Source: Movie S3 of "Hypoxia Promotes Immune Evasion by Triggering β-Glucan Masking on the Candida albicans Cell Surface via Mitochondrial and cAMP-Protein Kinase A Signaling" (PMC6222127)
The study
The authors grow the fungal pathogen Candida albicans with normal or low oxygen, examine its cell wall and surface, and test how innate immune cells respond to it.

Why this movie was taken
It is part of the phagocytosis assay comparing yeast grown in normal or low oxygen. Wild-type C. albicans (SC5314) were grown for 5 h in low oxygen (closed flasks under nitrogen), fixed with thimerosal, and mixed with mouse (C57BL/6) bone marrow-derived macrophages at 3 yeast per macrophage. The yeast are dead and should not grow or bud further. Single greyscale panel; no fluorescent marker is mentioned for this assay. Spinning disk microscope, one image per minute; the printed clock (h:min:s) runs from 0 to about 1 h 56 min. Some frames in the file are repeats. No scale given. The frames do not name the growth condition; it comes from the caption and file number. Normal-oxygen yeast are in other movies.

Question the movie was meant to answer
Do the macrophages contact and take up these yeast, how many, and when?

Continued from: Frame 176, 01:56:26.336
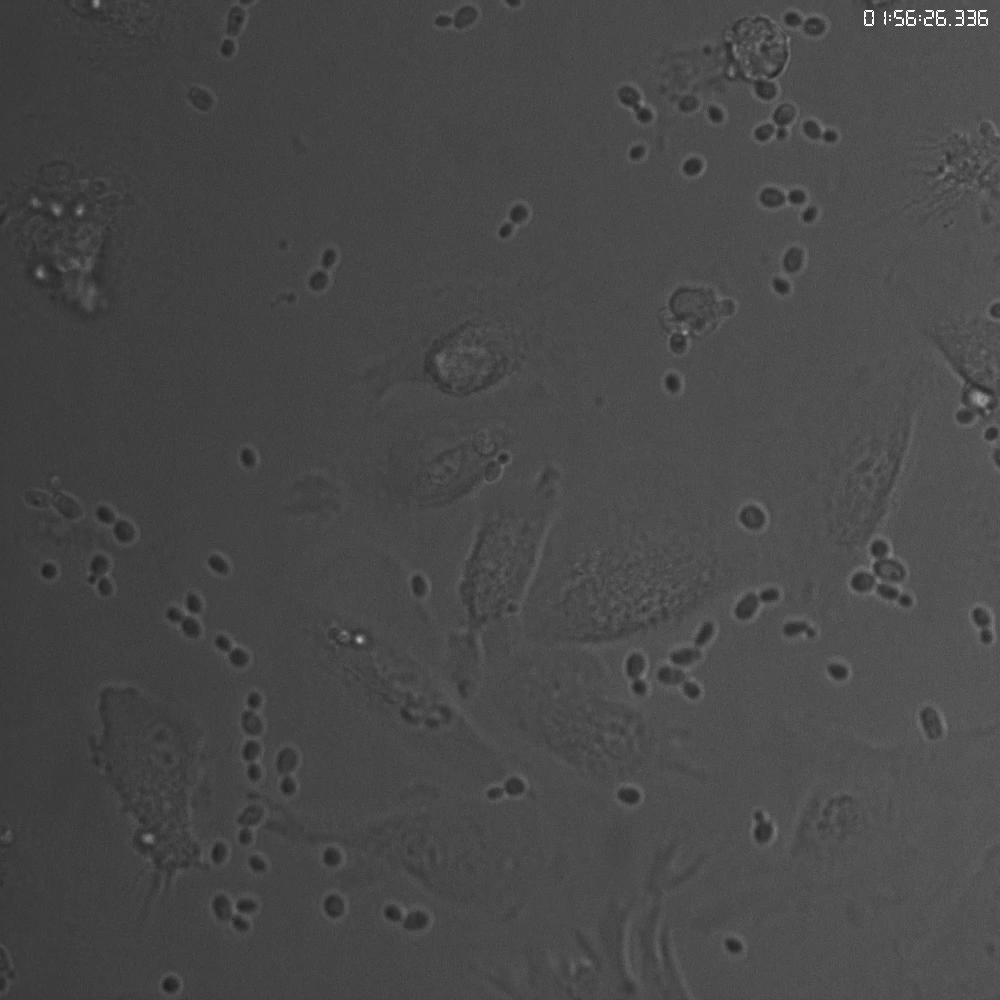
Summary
Macrophages capture yeast by sensing the fungal wall, pulling bound particles with actin and closing membrane around them. These Candida are dead, so they supply targets and wall ligands but no growth or escape.

Few yeast lie in the cell layer at time zero. By 14 min many more have settled or drifted in, and numbers keep rising to about 37 min, while macrophages ruffle, extend and retract processes. The lower-central macrophage takes in the clearest cargo, in two steps. A bright group at its margin turns dark and fixed inside it between about 6 and 11 min. A mother-bud pair then travels inward over its lamella from about 0:44, reaches the first cluster by about 1:11, and changes from ringed to dark and fixed between 1:18 and 1:20. Both cargoes are still there at 1:56, although the cell's broad lamella withdraws after about 1:38.

Most other encounters stay at the surface. The rounded macrophage holds one pivoting pair from about 5 min to the end. The right-border macrophage's apparent capture is exposed as surface-held at 1:27. Focus is lost at 0:50 and 1:19.

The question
Macrophages do contact these yeast. Contacts are clear from about 5 min, and from 20 min several macrophages hold yeast at any one time.

Uptake is answered only partly. One macrophage probably internalised two sets of budded yeast, about five bodies in all, by about 11 min and about 1:20. No other capture is convincing, and most yeast are free at 1:56.

The moment a phagosome sealed cannot be read: transmitted light does not separate inside from on top or beneath, the second change spans the out-of-focus minute, and cells near the borders are cut off. By eye, yeast crowd around several macrophages in the two normal-oxygen movies, while the other low-oxygen movie also leaves many yeast free. Fields were not counted, so this is only a hint. Other work reports that hypoxia masks wall β-glucan (PMC7343991), which would fit weaker engulfment.

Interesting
1. Budded yeast are held at macrophage margins yet keep pivoting, as on the rounded cell for about 110 min. In J774 macrophages, engulfment of bound yeast averages about 7 min, and UV-killed yeast are all taken up within 15 min (PMC3305454). Too few engaged receptors or awkward particle length could stall the cup. Tethering is fairly certain, its cause a guess. Test: compare single and budded yeast, with actin and Dectin-1 reporters and an inside-outside stain.

2. One yeast beside a faint flat cell, next to the bright rounded cell at upper right, stays in place from time zero, and a budded pair stays near it from 0:37 to 1:56, while free yeast rearrange. Firm binding to a failing macrophage, or to material on the dish, could explain this. I am moderately sure they are the same yeast. Test: viability dye and gentle flow.

3. A compact group of about five yeast beside the tall right-hand macrophage shifts but stays together from 0:59 to 1:56, uncaptured. Wall adhesion or incomplete mother-bud separation could hold it, and its size may hinder uptake. Identity across frames is likely, not certain. Test: sonicate before mixing, stain septa, and compare normal-oxygen yeast.

